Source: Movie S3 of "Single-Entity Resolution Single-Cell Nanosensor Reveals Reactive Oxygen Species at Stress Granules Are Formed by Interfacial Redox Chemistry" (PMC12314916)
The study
The authors use an electrochemical nanosensor to study redox activity at stress granules, membraneless bodies that form in the cytoplasm of stressed cells. They work on granules separated from cells and on granules inside living U2OS cells (a human line), and vary the surrounding solution.

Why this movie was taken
It is a fluorescence companion to nanosensor recordings in which the osmolarity outside arsenite-stressed cells was changed. Live arsenite-stressed U2OS cells were kept in isotonic or hypertonic solution for 30 min; the recordings used 330 and 730 mOsm/kg. Movies S3 and S4 cover these conditions; by order of mention this one is probably isotonic, but that is not certain. Single panel, green fluorescence on black; the green signal is presumably a stress granule marker, but the available text does not name it. The arsenite dose for this movie is also not given. The printed clock runs from 1 to 30 min. Scale bar 10 µm.

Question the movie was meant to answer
What happens to the size and number of stress granules in living stressed cells while they are held in this solution?

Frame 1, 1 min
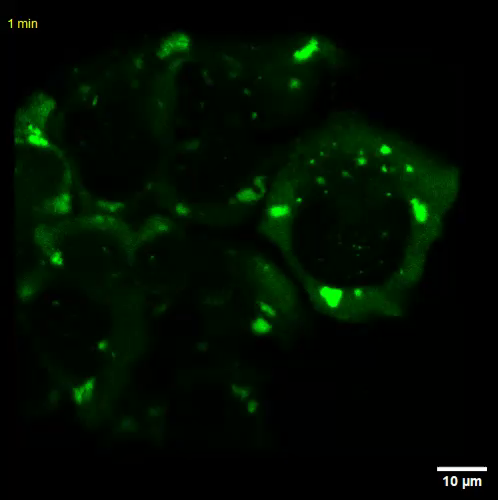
These U2OS cells have already responded to arsenite, and their stress granules are in place as the recording starts. From other work, arsenite's oxidative stress activates the kinase HRI, which phosphorylates eIF2α and blocks translation initiation [PMC5344523]. Ribosomes run off, and the exposed mRNAs are bound by proteins such as G3BP1, which condense with them into granules that keep exchanging molecules with the cytosol.

The brightest cell shows both phases of the marker, presumably a granule protein: a diffuse cytoplasmic pool and dense bodies within it. The pool surrounds a large dark round region, most likely the nucleus, which largely excludes the marker; the faint specks there could be small granules above or below it. Three large granules, about 4–5 µm long, sit in the perinuclear cytoplasm beside a dozen or so of about 1–2 µm. Their lobed, angular outlines suggest clusters that fused without fully rounding up, so they are probably viscous or partly solid. Neighbouring cells have a dimmer pool and mostly dimmer granules, probably because they express less marker or lie partly out of focus, although the uppermost cell's bar-shaped granule, nearly 6 µm long, is just as bright.

The test is whether this population holds steady. Hypertonic medium would draw out water and crowd the cytoplasm, favouring condensation [PMC7948973]; isotonic medium, probably used here, should leave mainly slow fusion, growth or dissolution.

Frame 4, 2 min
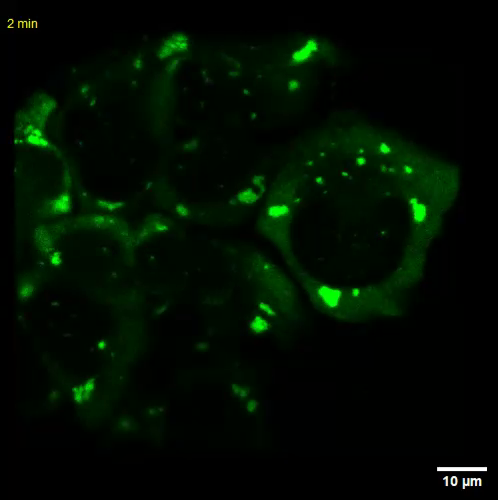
The granule population is essentially holding steady over this first minute. In the brightest cell, the three large perinuclear granules keep their size, lobed outlines and positions. None has rounded up, as low-viscosity droplets of this size probably would have, although a minute is a short test.

Most of the faint specks over the nucleus are no longer visible, leaving one compact spot. A small change of focus would do this if the specks are small granules lying above or below the nucleus, and one minute gives no reason to read it as dissolution. Granules in neighbouring cells look sharper, but the opening frame is more coarsely encoded than the next, so that sharpening says little about assembly or focus.

The cell outline and diffuse marker pool barely change, so no rapid shrinkage is under way. That fits isotonic medium, but would also fit cells that had already lost water before recording began.

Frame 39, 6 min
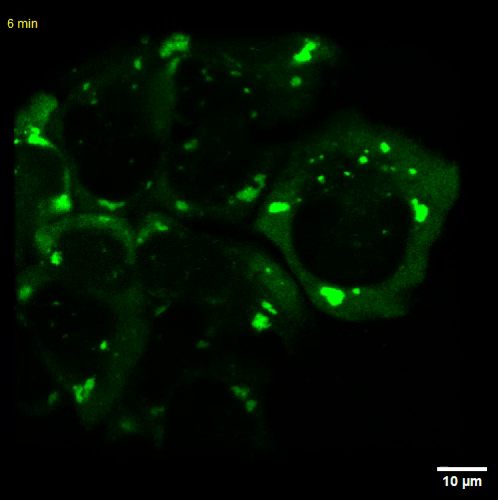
The granules are still persisting, neither growing nor dissolving clearly, but the large ones are slowly changing shape. In the brightest cell, the granule below the nucleus goes from a compact wedge to a longer, more lobed body, and the bar-shaped granule in the uppermost cell also becomes more irregular. Surface tension alone would round them, so forces from the surrounding cytoplasm, perhaps cytoskeletal, are probably deforming soft, viscous bodies; rotation or a slight focus change could contribute. In the adjacent cell, a hooked granule draws in and its gap partly fills, which may be slow coalescence of one cluster.

Small granules remain largely traceable and shift by only about a micrometre or less, some relative to their neighbours. Crowding or tethering probably limits their encounters, and none in the brightest cell clearly fuses.

The outlines of the cell and its nucleus hold, with no progressive concentration of the diffuse pool. Ongoing water loss therefore looks unlikely, although earlier shrinkage remains possible.

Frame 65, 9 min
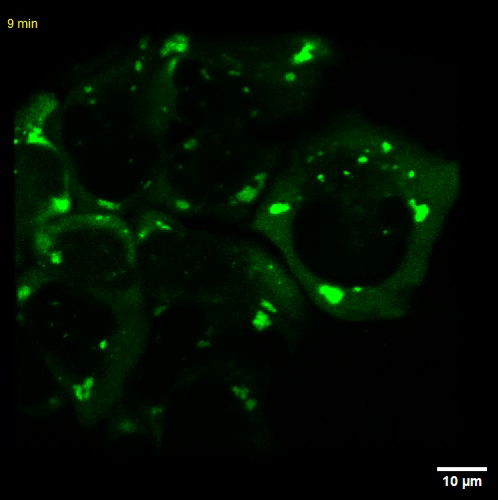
The stress granules remain in a near-steady state in the brightest cell: over three minutes the large ones neither grow nor dissolve clearly. Its diffuse pool looks about a sixth dimmer from 7 min onward, in one step and without any matching granule growth or a similar drop in the lower-left cell. A slight shift or tilt of the focal plane is therefore likelier than marker moving into granules.

Contact is not leading to rapid fusion. The granule on the outer side of the nucleus keeps a small lobe joined by a narrow neck, where a low-viscosity droplet would probably have merged and rounded. The hooked granule next door also keeps a distinct lobe, weakening my earlier suggestion of ongoing coalescence. Viscous or partly solid material probably resists merging, though looser tethering of separate granules could look the same.

Behaviour differs between neighbours. In the uppermost cell, a small granule drifts about 1.5 µm while its large bar-shaped neighbour barely moves, suggesting local cytoplasmic motion. Beside the large clustered granule at the top edge of the cell group, a faint body emerges and reaches about 1.5 µm across; it could be growing or rising into the plane. Stable cell outlines give no sign of ongoing water loss.

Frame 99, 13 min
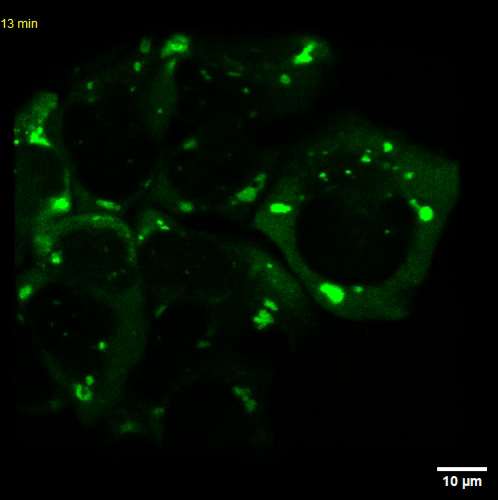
One large granule now behaves like a viscous liquid. In the brightest cell, the granule on the outer side of the nucleus changes from an angular body to a nearly round one about 3 µm across between about 9 and 11 min, then holds that shape. Surface tension probably drove this minute-scale rounding, although rotation could contribute. My earlier "partly solid" reading therefore looks too general.

Its small lobe does not merge. As the main body shifts roughly 1 µm outward, the lobe stays behind, and the neck between them lengthens and thins without visibly breaking. A simple liquid bridge would tend to retract or pinch off, so the lobe is probably stiffer or tethered, perhaps to cytoskeleton.

In the neighbours, granules change in section in opposite directions. The new body at the top edge of the cell group enlarges from about 1.6 to 4 µm², while the uppermost cell's bar shrinks by about a tenth. Growth and loss of single granules, or slow movement through the plane, would both fit. In the lower-left cell, a clustered granule opens into a hook and its small neighbour separates at about 11 min.

The brightest cell's area and diffuse pool remain steady, so there is local remodelling without a population-wide response.

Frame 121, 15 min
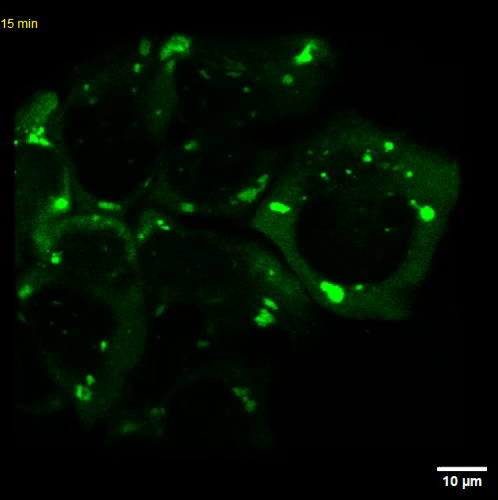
The granule population keeps its balance, but its individual bodies do not all relax toward spheres. In the brightest cell, the outer granule stays round at about 3 µm, so its rounding has now held for about four minutes. Its small lobe also stays attached by the same thin neck. A simple liquid bridge this thin would probably have retracted or broken within minutes, which strengthens the case for stiffer material or a tether.

The granule below the nucleus goes the other way: its upper end becomes a more distinct lobe set off by a shallow waist. Surface tension alone would erase that waist, so cytoplasmic forces or slight rotation probably contribute. The elongated granule on the inner side of the nucleus visibly tilts between 13 and 14 min, which shows that whole granules can turn. In the lower-left cell, the hooked granule closes toward a ring while its small neighbour stays separate, so the earlier opening was reversible or partly a change in orientation.

The enlarging body at the top edge of the cell group keeps gaining area. Small granules mostly persist with submicrometre shifts. Steady cell outlines and diffuse marker again show no ongoing water loss.

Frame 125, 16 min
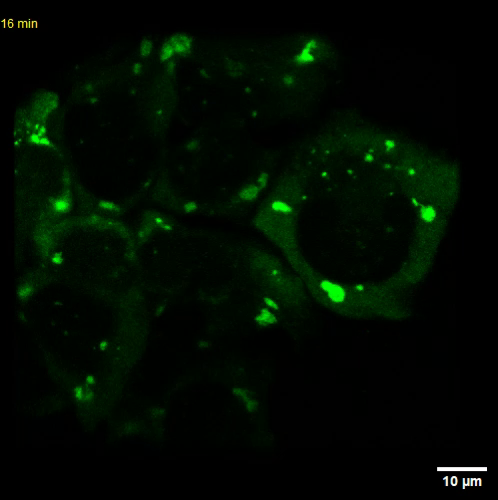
Over this minute, granules and diffuse marker in nearly all the neighbouring cells dim together, while the brightest cell changes much less. The area of neighbouring granules above a fixed brightness falls by about a third in one step. Dissolution should return marker to the cytosol and brighten the pool there, but that pool dims as well. A sudden shift or tilt of the focal plane is therefore much likelier than coordinated disassembly.

Other changes at the same moment need the same caution. In the lower-left cell, the ring-like granule now shows a bright lobe and a dim one joined weakly at the base; one side may simply have left the plane, so this is poor evidence for renewed opening. In the brightest cell, the outer granule's small lobe turns from a rounded end into a thin streak, and one speck over the nucleus fades, which could likewise be a different slice through unchanged bodies.

The outer granule itself stays about 3 µm across with a slightly angular outline, and its lobe neither retracts nor merges. The granule below the nucleus keeps its waist, which favours slow relaxation or outside constraint. The brightest cell's outline holds, again giving no sign of water loss.

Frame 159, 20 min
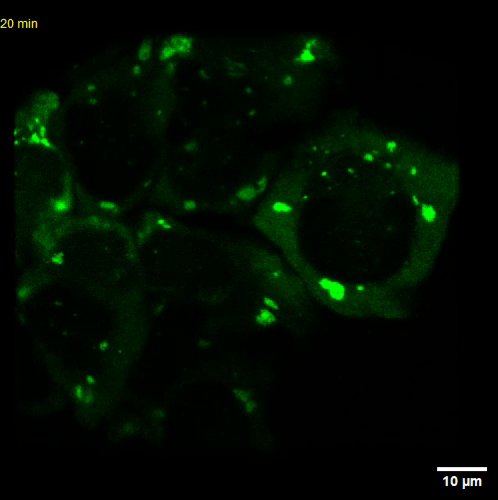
The granules still hold their overall balance, but several clusters loosen. In the brightest cell, the outer granule becomes a blunt, angular body. The neck to its small lobe fades steadily until it is only about twice as bright as the surrounding pool, while the lobe stays in place as a narrow streak. A draining liquid neck should leave a retracting, rounding lobe, so this again favours a stiffer or tethered lobe; a slight tilt out of focus could also hide the neck.

The granule below the nucleus becomes more angular and keeps its waist, so surface tension is still not prevailing. Elsewhere, the dense mass beside the nucleus of the cell at the field's edge resolves into several compact granules with gaps between them, and the uppermost cell's bar loses brightness along its upper arm. Both could reflect loosening or turning of clusters. The lowest cell's two bodies, which were already separate early in the recording, sharpen again.

The body at the top edge of the cell group continues to enlarge in section, against the trend of the bar. Most small granules remain traceable with submicrometre shifts. Steady cell area and diffuse marker again argue against ongoing water loss or large-scale dissolution.

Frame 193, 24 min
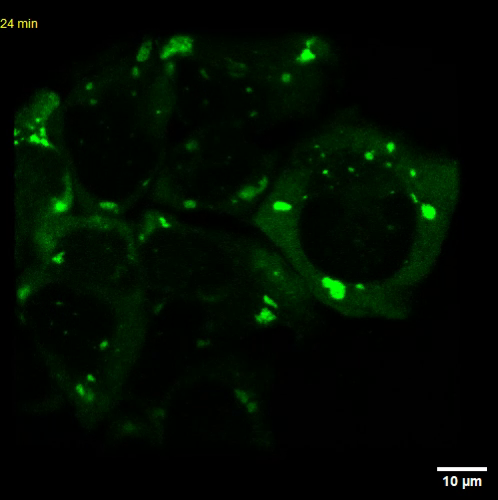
The stress granules stay in balance in the brightest cell: the large ones neither grow nor dissolve clearly, and no wave of new small granules appears. Their remodelling is now slight. The granule on the inner side of the nucleus smooths from a tapered body into a capsule, while the outer granule becomes rounder again. Surface tension probably smooths their edges, but neither the capsule's length nor the waist of the granule below the nucleus is erased, so relaxation is slow or constrained.

The small lobe beside the outer granule remains a narrow streak pointing toward it, with at most a faint link, and the two lie slightly farther apart. Four more minutes without rounding or retraction support stiff or tethered material over a draining liquid neck.

In the uppermost cell, the bar's upper arm narrows to a dim stalk, leaving most of its marker in a compact base; the arm could be retracting, thinning or leaving the plane. The body at the top edge of the cell group reaches about 8 µm² in section. In the adjacent cell, the curved arm and main body of one granule remain joined. Cell area and the diffuse marker pool hold steady, so there is still no sign of ongoing water loss.

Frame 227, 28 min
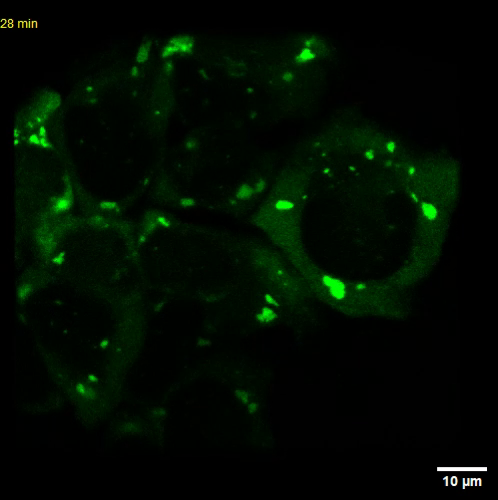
The granule population remains in balance near the end of the recording, and what changes is again shape. In the brightest cell, the outer granule goes from rounded to a teardrop whose tip points at its narrow neighbouring lobe, while the lobe stays a streak on the same line, now more than 4 µm from the body's centre. Surface tension would pull that tip in, so a pulling link, perhaps a residual strand or shared cytoskeletal attachment, probably acts between them. The link is at most faint, and slight turning could give a similar outline.

The granule below the nucleus stays elongated and lobed, and the capsule on the nucleus's inner side does not shorten, so neither is relaxing toward a sphere. In the uppermost cell, the former bar becomes a compact body with a small, nearly detached piece where its upper arm was, which could be fission, draining of the arm or a tilt out of plane. In the adjacent cell, the link between the curved granule's body and lobe dims slightly but does not break.

A few small granules near the nucleus dim while others persist, which could be slight focus drift. Cell area and the diffuse marker pool again hold.

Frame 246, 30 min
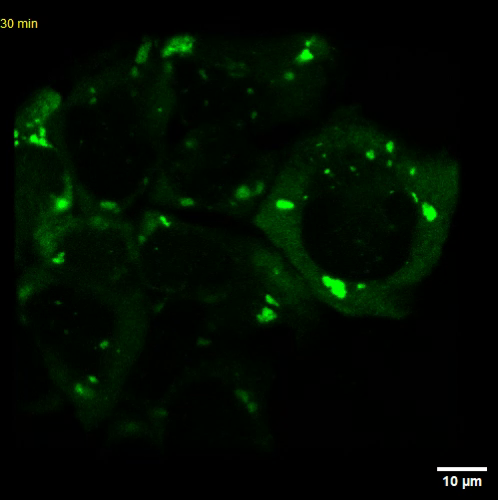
The stress granules end the half hour with the population largely intact: the large bodies of the brightest cell persist, and no wave of new granules has formed. Arsenite's translation block has probably not been relieved enough for disassembly, though eIF2α phosphorylation is not visible here. Single granules in the neighbours have changed more: the uppermost cell's bar now covers less than half its first area in this plane, while the body that emerged at the top edge of the cell group is nearly 5 µm long.

Shape still changes slightly. In the brightest cell, the granule below the nucleus becomes more ragged along its edge, and the capsule on the nucleus's inner side stays elongated. The outer granule keeps its blunt tip toward the neighbouring lobe, which is now a thinner streak with no clear bridge. Its failure to round up still fits stiff or tethered material.

One small granule above the nucleus sharpens from a blur to a compact spot while others fade, supporting focus drift over dissolution at 28 min. The brightest cell keeps its area to within about 1%, although its outer flank has crept outward by about 2 µm. Constant area fits isotonic medium, but cells already adapted to hypertonic medium could look similar.

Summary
Arsenite stress probably stalls translation in these U2OS cells, and the released mRNAs condense with RNA-binding proteins into stress granules (known from other work). The granules were already formed at 1 min and coexisted with a diffuse cytoplasmic marker pool. Through 30 min the cells kept both phases, without clear wholesale dissolution or a new wave of granules. Individual granules remodelled instead. In the brightest cell, the granule below the nucleus lengthened from about 5 to 6 µm while narrowing from about 3.5 to 3 µm. The outer granule rounded by about 11 min, then became angular, round and teardrop-shaped by turns. Its lobe was left behind on a thinning neck that faded steadily to a faint link by about 22–24 min. In neighbouring cells, one bar-shaped granule shrank in section, another body emerged and enlarged, and one dense cluster resolved into separate granules. Slow viscous relaxation, tethers and cytoplasmic forces probably compete, although turning and focus drift could mimic some changes. Between 15 and 16 min most neighbouring cells dimmed at once and stayed dimmer, most likely a lasting focus shift.

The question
Most large granules persisted, and their number changed little over 30 min. The 1, 9, 15, 24 and 30 min frames show this best in the brightest cell, where all three large granules and several small ones remain traceable. None of the three gained area: the granule below the nucleus went from about 13 to 12.4 µm², and the inner one lost about a quarter, partly at the focus shift. Neighbouring granules covered about a third less area after that shift, then held roughly steady. Exceptions were the uppermost bar, about 11 to 5 µm², and one body that grew from barely detectable to about 8 µm²; one optical plane cannot separate growth or loss from movement through it. For comparison, in another movie of this study granules assemble from the diffuse pool and their total area more than triples, so a wave of assembly would have been obvious. The movie answers partly: clearly against large-scale assembly or dissolution, weakly on modest changes. It cannot show an osmotic effect alone, because the condition is unconfirmed and no frame precedes the exposure.

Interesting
First, the brightest cell's nucleus and most surrounding granules shift about 1–2 µm in roughly the same direction between 2 and 30 min, while other cells stay put. The cell's outer flank advances about 2 µm, filling a concave stretch, and the cytoplasm behind the nucleus thickens, yet total cell area stays within about 1%. The cell is therefore redistributing its contents, perhaps by slow spreading or crawling, rather than losing volume visibly. Granules may be coupled to the nucleus through cytoskeleton or ER. Confidence in the shift is high, in the coupling moderate to low; track granules with labelled nuclei, ER and microtubules, then depolymerise the microtubules.

Second, as the outer granule moves about 2 µm outward with this flank, its lobe does not follow: their separation grows from about 2 to 4.5 µm, and the lobe becomes a narrow streak that neither rounds nor merges. It could be stiff or tethered. Confidence is low to moderate; use volumetric imaging and FRAP (recovery after bleaching) of lobe and body separately.

Third, the uppermost cell's bar becomes a compact body with a small separate-looking piece by about 25–27 min, while a body in a neighbouring cell enlarges. The bar could be splitting, retracting after a tether loosens or dissolving in part. Confidence is low, since turning or leaving the plane would look similar; fast z-stacks would decide, and actin or microtubule inhibitors would test for pulling.

